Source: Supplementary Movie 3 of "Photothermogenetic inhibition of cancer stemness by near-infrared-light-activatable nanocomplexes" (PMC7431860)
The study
The authors make carbon nanohorn particles coated with PEG and an antibody against TRPV2, a heat-sensitive ion channel. The particles absorb near-infrared light and turn it into heat. The authors test what laser light plus these particles does to cultured cancer cells and tumours with or without extra TRPV2.

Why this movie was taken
It is one of a set of live calcium recordings comparing human osteosarcoma U2OS cells with and without TRPV2 overexpression, and with and without particles. Here the cells stably overexpress mCherry-tagged TRPV2 and received no particles. Green is the calcium indicator Fluo-8 (brighter when calcium inside the cell rises); mCherry is not shown. The methods give a 1064-nm laser, 0.7 W (about 97 mW per square mm), for 1 s, aimed through a fluorescence microscope. Single panel. The laser spot, laser time, clock and scale bar are not marked in the first and last frames; frame interval and real duration are not stated.

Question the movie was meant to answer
Does the calcium signal in these cells change or not around the laser exposure, and if so, when and where?

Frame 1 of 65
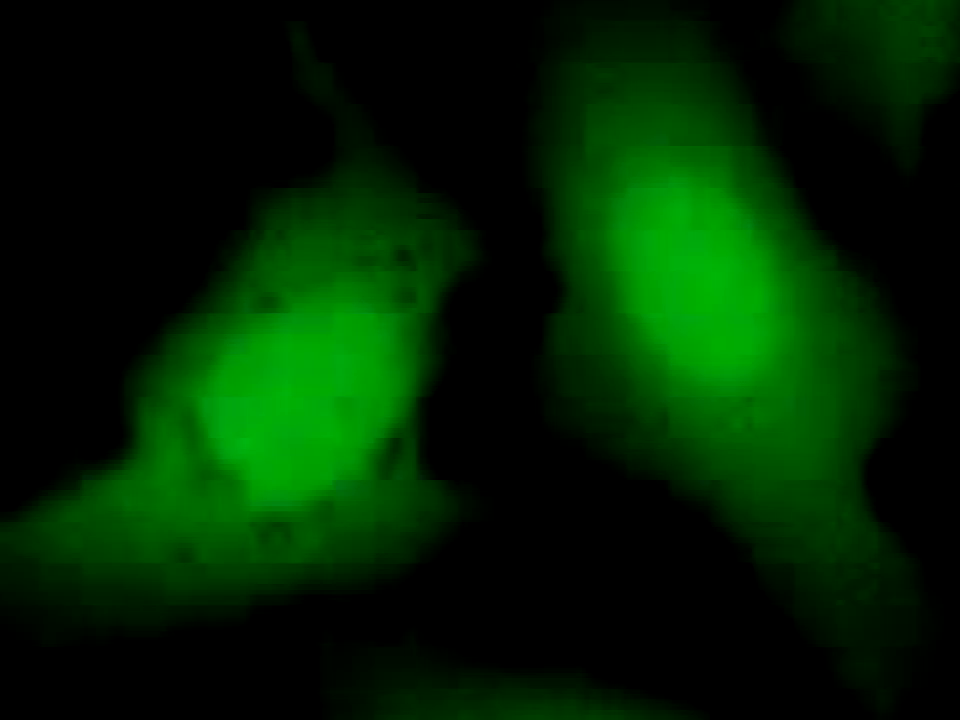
These U2OS osteosarcoma cells carry extra TRPV2, a calcium-permeable cation channel that, in rodent work, opens only at strongly noxious heat, above about 50 °C. Cells hold free cytosolic calcium near 100 nM against millimolar levels outside, using pumps in the plasma membrane and endoplasmic reticulum, so even brief channel opening should let calcium rush in and Fluo-8 brighten. With no nanohorns to absorb the near-infrared light, this recording asks whether the laser pulse alone, through slight warming of water and cell, is enough to open the overexpressed channels.

For now the cells look at rest, though one frame cannot prove it. Two spread, elongated cells, with parts of two neighbours, show smooth Fluo-8 signal tapering into their processes, with no bright rim or local hotspot to suggest calcium entry. The brightest oval in each is probably the nucleus: calcium and dye pass through nuclear pores, the cell is thickest there, and the dye often fluoresces more strongly in nucleoplasm, so this need not mean higher nuclear calcium. Small dark spots around the left cell's nucleus are probably vesicles or other organelles that exclude dye. Because Fluo-8 brightness also depends on loading and thickness, each cell's later signal must be judged against its own baseline.

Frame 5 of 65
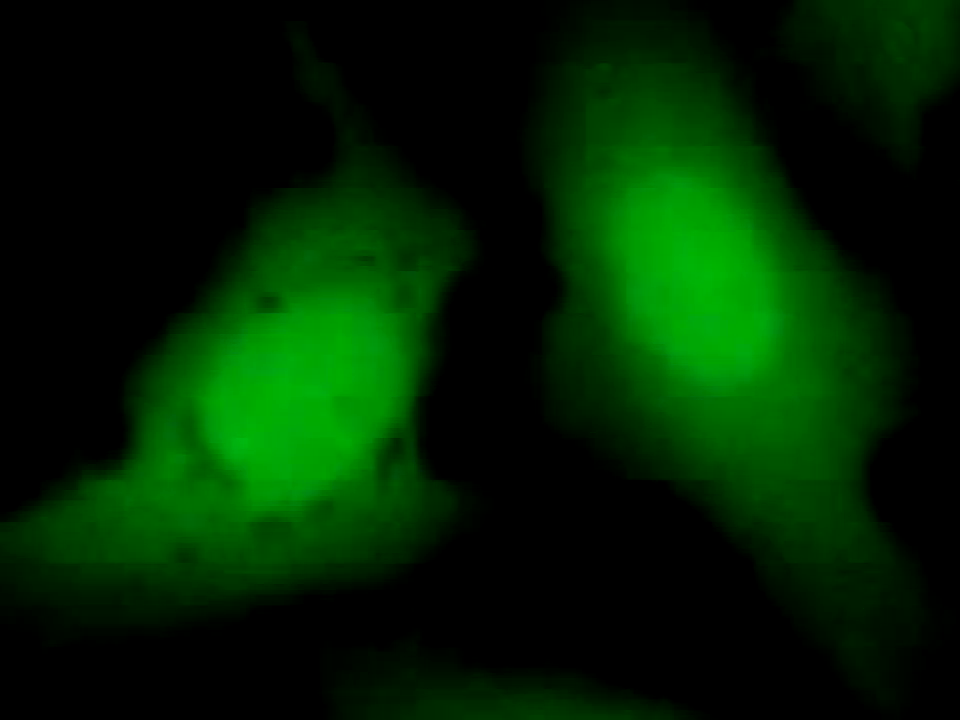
The cells hold their calcium steady: across these first five frames, Fluo-8 in both main cells and in the parts of their neighbours stays at its starting level, in nucleus and cytoplasm alike, with no wave, flash or brightening at the cell edge. The small differences around the left cell's dark, dye-excluding spots are no larger than frame-to-frame flicker and compression.

A flat signal means that calcium entering the cytosol, by leak or through channels, is probably matched by removal through the plasma-membrane and endoplasmic reticulum pumps. The extra TRPV2 is therefore not producing spontaneous calcium spikes large enough to see here. It could still leak slightly, because a constant leak balanced by pumping would give the same flat trace, and Fluo-8 brightness alone does not give absolute calcium. Since the laser time is unmarked, this stretch serves as a provisional baseline and cannot yet count as a failure to respond.

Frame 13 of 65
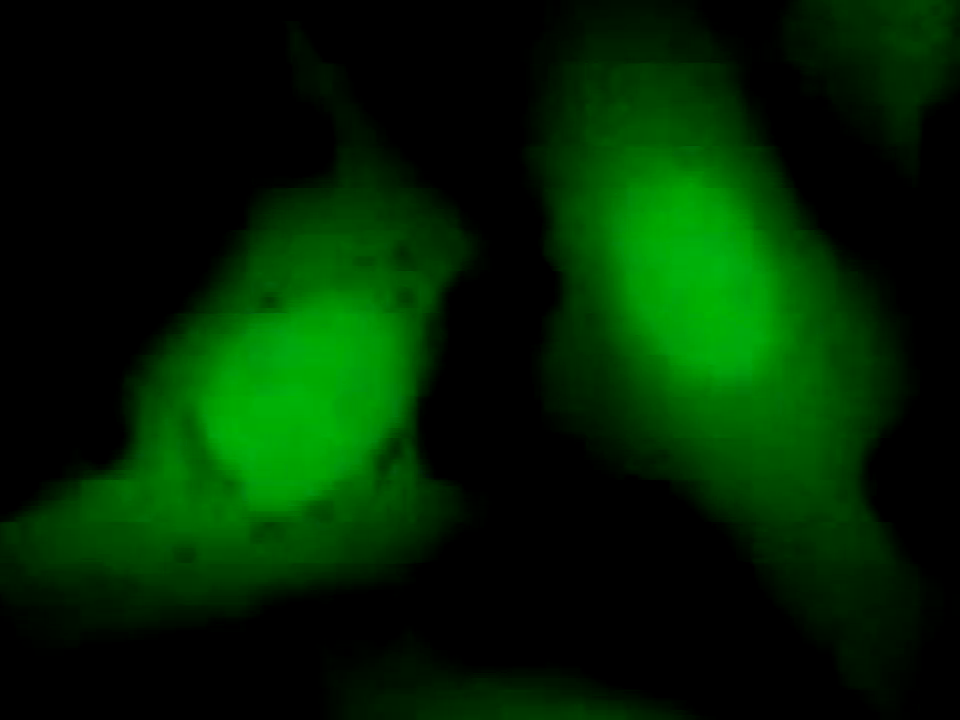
The cells still hold their calcium at its starting level: through frame 13, Fluo-8 in the nucleus, cytoplasm and thin processes of both main cells, and in the visible parts of their neighbours, shows no rise beyond flicker. If many TRPV2 channels had opened for long, calcium should have brightened the cell edge first or, once mixed, the whole cell. Neither cell does this, and no patch brightens as it might if the endoplasmic reticulum were releasing its store.

The flat signal also gives no hint of when the laser fired. Warming by itself usually dims fluorescent dyes slightly, yet no shared dip appears; a small or brief one could be missed. So either the pulse has not come yet, or it has passed without a visible calcium response. The dark spots in the left cell stay roughly in place, so its cytoplasm shows no gross disturbance.

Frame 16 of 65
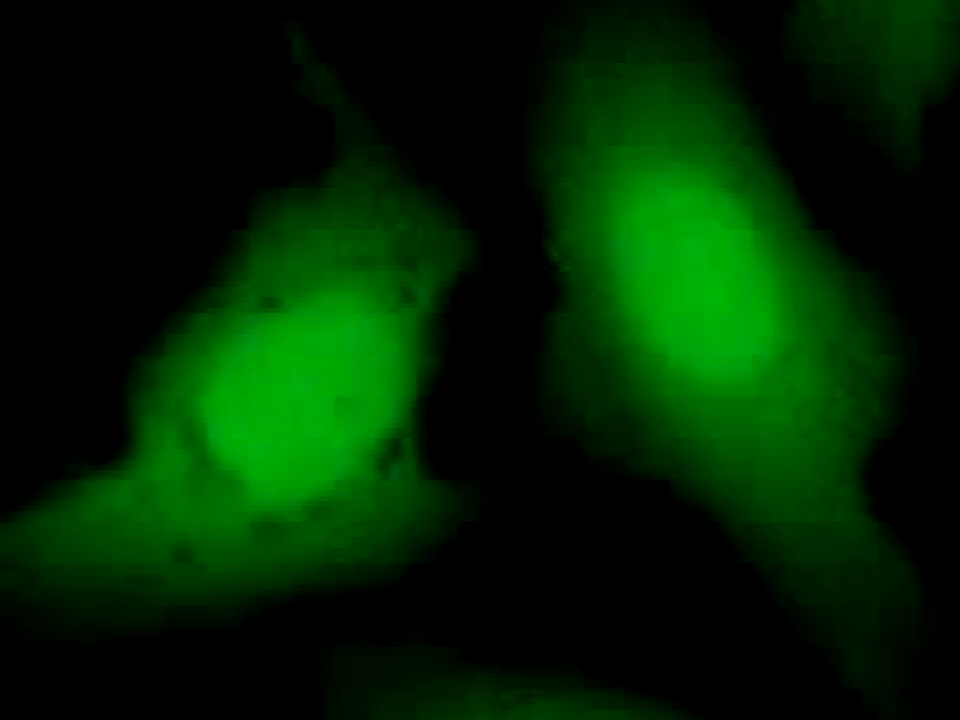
The cells are still at resting calcium. From frame 13 to 16, Fluo-8 keeps the same level in the nucleus and cytoplasm of both main cells and in the visible parts of their neighbours. The slight mottling in the right cell's cytoplasm beside its nucleus is no larger than compression flicker, and it neither grows nor spreads as calcium entering through TRPV2 or leaving the endoplasmic reticulum would.

The dye should have room to report such a rise. Fluo-8 binds calcium with a dissociation constant of roughly 400 nM, so near a typical resting level of 100 nM most of it is calcium-free. The thin, dim cytoplasm and processes are the best place to look, because they are far from the brightest signal and have a high membrane area for their volume. They stay dim here, so any channel opening is too small or too brief to detect. Whether the laser has fired remains unknown.

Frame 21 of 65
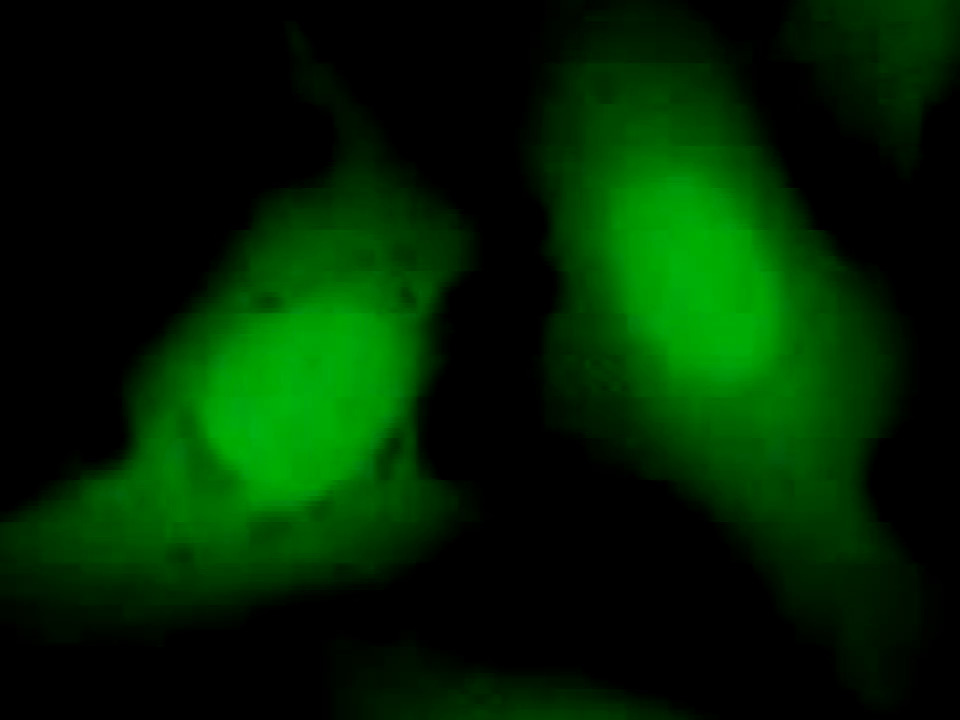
The cells are still holding resting calcium. Through frame 21, Fluo-8 stays level in the nuclei, cytoplasm and processes of both main cells and in the visible parts of their neighbours. The faint speckle in the right cell's thin cytoplasm beside its nucleus is no larger than compression flicker, and the signal around it does not rise.

Overexpressing a channel does not by itself mean much calcium entry. In other cell types, much TRPV2 sits in internal membranes until growth factors or other stimuli move it to the surface, and some studies found human TRPV2 insensitive to heat. Since mCherry is not shown, this movie cannot tell how much channel is at the plasma membrane. Closed channels, few surface channels, or a small leak matched by pumping would all look the same here. With the laser time unmarked, the flat signal still cannot separate an unstimulated cell from one that did not respond.

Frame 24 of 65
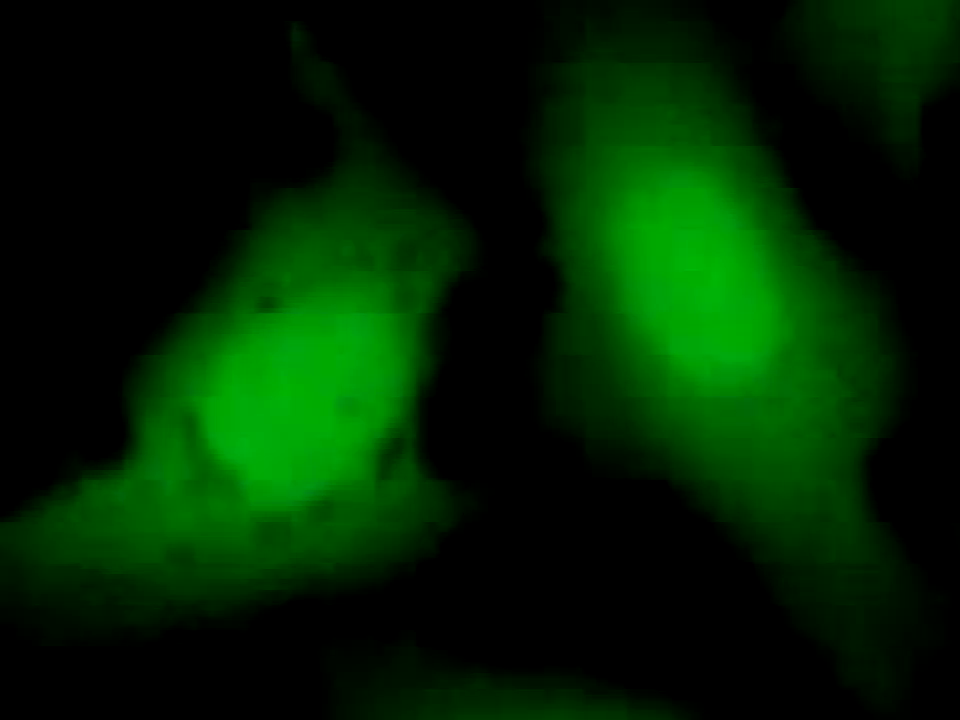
The cells remain at resting calcium: from frame 21 to 24, Fluo-8 stays level in the nuclei, cytoplasm and processes of both main cells and their visible neighbours. The right cell's nuclear border looks slightly softer and the left cell's dark organelles less distinct, but the signal does not brighten or spread, so focus or compression is a likelier cause than calcium movement.

A rough estimate shows how little heat the channels would get without nanohorns. Water absorbs 1064-nm light weakly, about 0.1 to 0.15 per cm, so the stated 97 mW per square mm for 1 s should warm the medium directly by only about 0.3 °C, far below the heat threshold of rodent TRPV2. Absorption by the dish or stage could add some heat. Calcium dyes of this family respond strongly to temperature (PMC5072694), and in the companion recording of U2OS cells with neither extra TRPV2 nor particles, Fluo-8 twice dims by 1 to 2% in both cells for roughly 25 frames and then recovers, probably because the laser warms the dye. The nuclei and main cytoplasm here stay within about 1% of their starting level, with no such shared dip, so the pulse has probably not come yet.

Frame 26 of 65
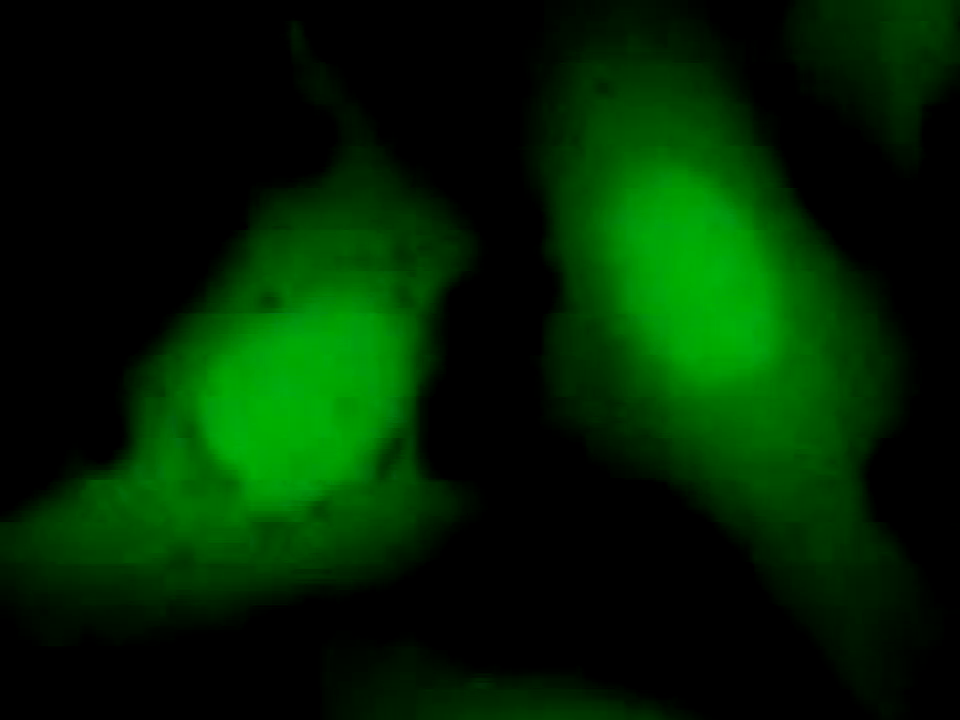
The cells still hold resting calcium: from frame 24 to 26, Fluo-8 shows no sustained rise in the nuclei, cytoplasm or processes of either main cell, or in their visible neighbours. The right cell's nuclear border is crisp again and a small dye-excluding spot, probably a vesicle, is visible in its upper cytoplasm. Detail returning without brightening supports focus or compression, not calcium movement, as the cause of the softening at frame 24.

TRPV2 is not the only possible source of a heat response. In HeLa cells near body temperature, brief laser warming of well under a degree has been reported to trigger calcium release from the endoplasmic reticulum through IP3 receptors as the cell cools again. Such a release would probably appear as a burst through the cytoplasm, and neither cell shows one. Without the laser time, this cannot show that the store resisted the pulse.

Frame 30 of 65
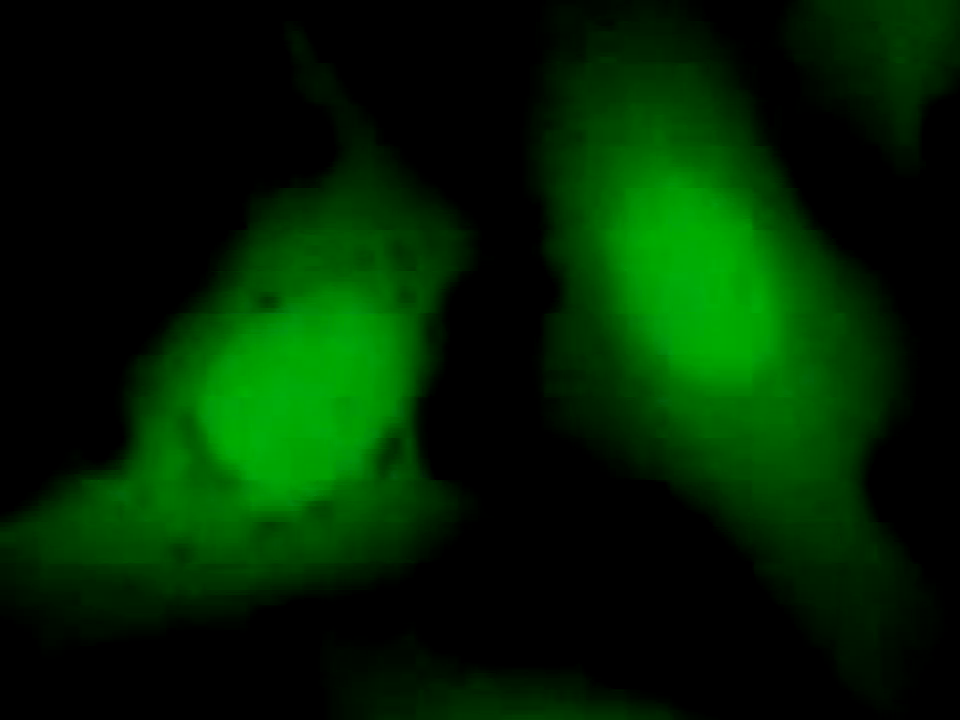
The cells now dim slightly together. Fluo-8 holds to frame 27, steps down at frame 28, and by frame 30 sits 1 to 2% below its start in the nuclei and main cytoplasm of both main cells, with the lower neighbour's thin edge down more. No region brightens. A calcium signal would spread within a cell or start at different times in different cells, so one onset shared by nuclei, cytoplasm and separate cells points to something imposed on the whole field.

The likeliest cause is the laser itself. Warming lowers the fluorescence of many dyes, and in companion recordings of U2OS cells without extra TRPV2, a shared dip of similar size comes and goes. The fall is therefore probably dye warming and marks the start of the pulse, though a small real drop in calcium or a slight focus shift cannot be ruled out; the cells stay about as sharp as before. TRPV2 opening would do the opposite and brighten the cells. The left cell's perinuclear, dye-excluding spots keep their places, and there is no flood of calcium or loss of dye of the kind a torn membrane would cause.

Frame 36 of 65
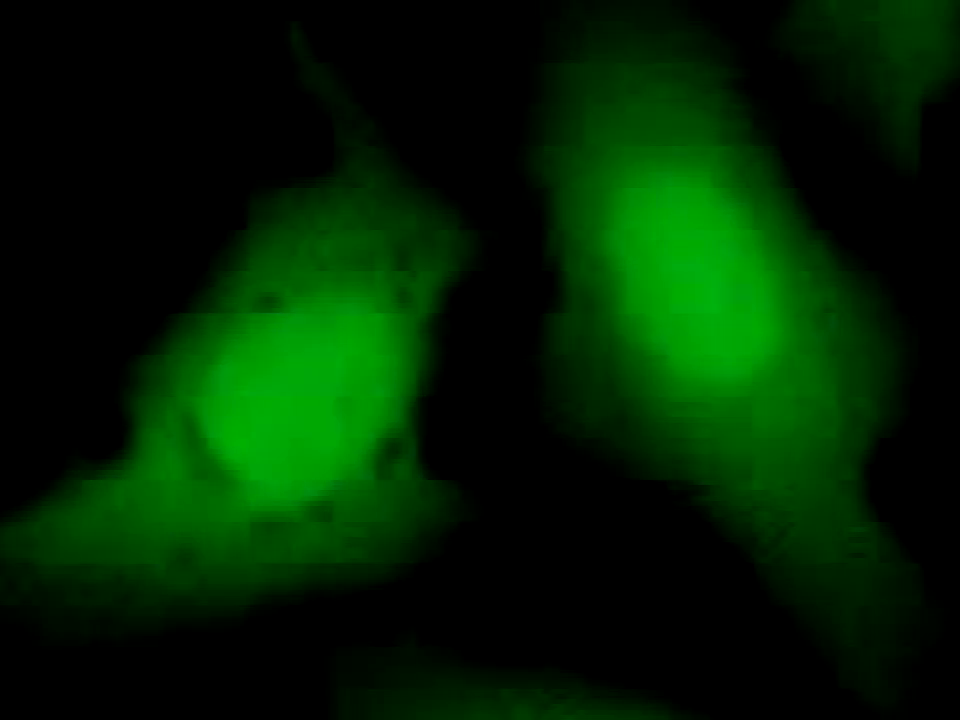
The shared dimming deepens without any calcium rise. From frame 30 to 36, Fluo-8 falls to about 2 to 3% below its start in the nuclei and main cytoplasm of both main cells, and rather more in the neighbours' dim edges, where a small loss shows as a larger fraction. The fall is steepest in its first few frames and then slows, as expected if the dye follows a temperature that climbs quickly and then more gradually under steady light. In frame 36 faint speckle appears in the right cell's lower process, but the surrounding signal does not brighten, so compression is likelier than local calcium release.

If this is warming, TRPV2 is being tested now. The cells with extra channel but no nanohorns dim as the companion cells without extra channel do, so the channel adds no visible influx so far. A dip this size might mean a degree or more of warming rather than my 0.3 °C estimate, but I have no calibration for this dye and display. Calcium-binding proteins, which in many cells capture roughly 99% of entering calcium, together with the falling dye signal, could still hide a brief opening of a few channels. A large influx would overcome both.

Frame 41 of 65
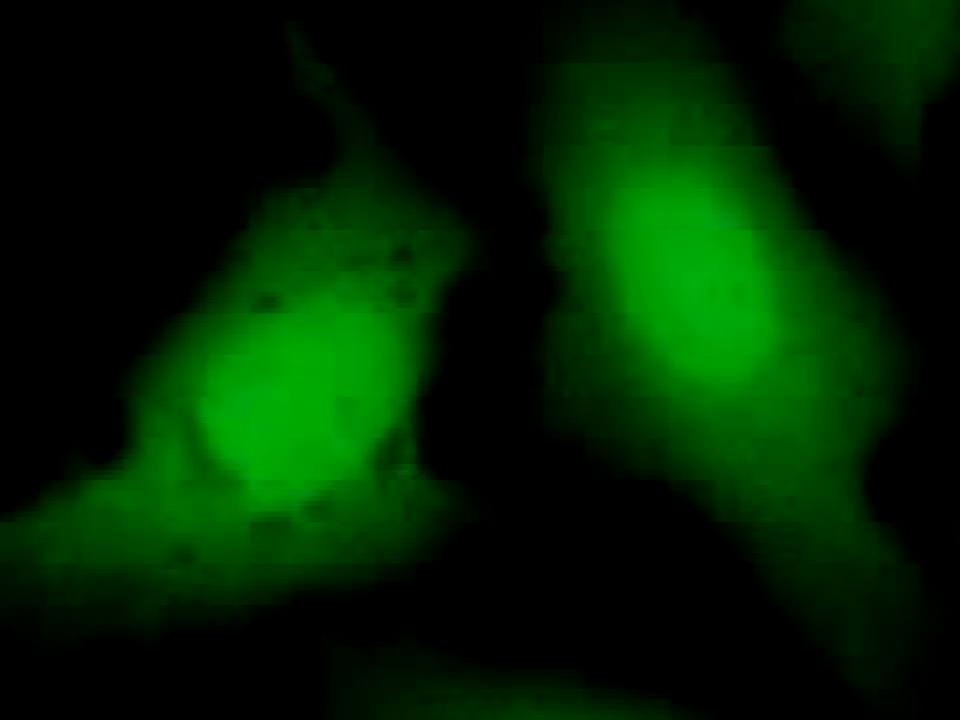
The cells stay slightly dimmed together and show no calcium rise. From frame 36 to 41, Fluo-8 remains about 2 to 2.5% below its start in the nuclei and main cytoplasm of both main cells, and lower still in the neighbours' edges. The speckle in the right cell's lower process is gone by frame 38 without leaving a brighter patch, which supports compression. The left cell's dye-excluding organelles look crisper above the nucleus but stay in place, so focus has not plainly been lost and warming of the dye remains the better reading of the dip.

The probable warming has now lasted over a dozen frames, yet no TRPV2 influx appears on top of it. The channel's own properties may explain this. Rat TRPV2 opens above 50 °C and, once strongly heated, becomes easier to open, with its threshold falling below 40 °C, whereas human TRPV2 expressed in other cells did not respond to heat up to 60 °C (PMC11403965). Whichever version these cells carry, channels never heated before would be poorly primed for so mild a pulse.

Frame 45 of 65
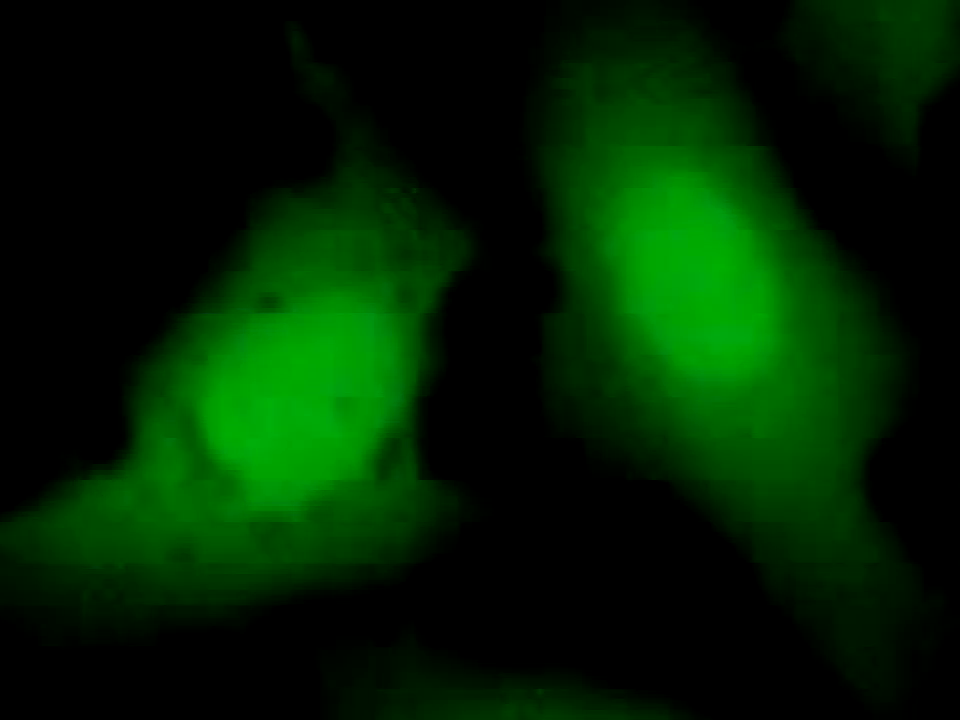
The cells remain dimmed together, still without a calcium rise. From frame 41 to 45, Fluo-8 stays about 2 to 3% below its start in the nuclei and main cytoplasm of both main cells. The right nucleus is as dim as the rest, and its cytoplasm drifts slightly lower, the opposite of what calcium entry through TRPV2 would do. The left cell's dye-excluding organelles above the nucleus fade from view without the cytoplasm around them changing, which fits compression.

The nearly flat low level fits cells held warm under steady light, with heat arriving about as fast as it leaves. It also limits what the endoplasmic reticulum can be doing. In many cells, emptying that store opens Orai channels in the plasma membrane, which can hold calcium raised for minutes; neither the first burst nor the slow climb is visible. A small release could be masked by the dimmed dye, but a strong one should still stand out.

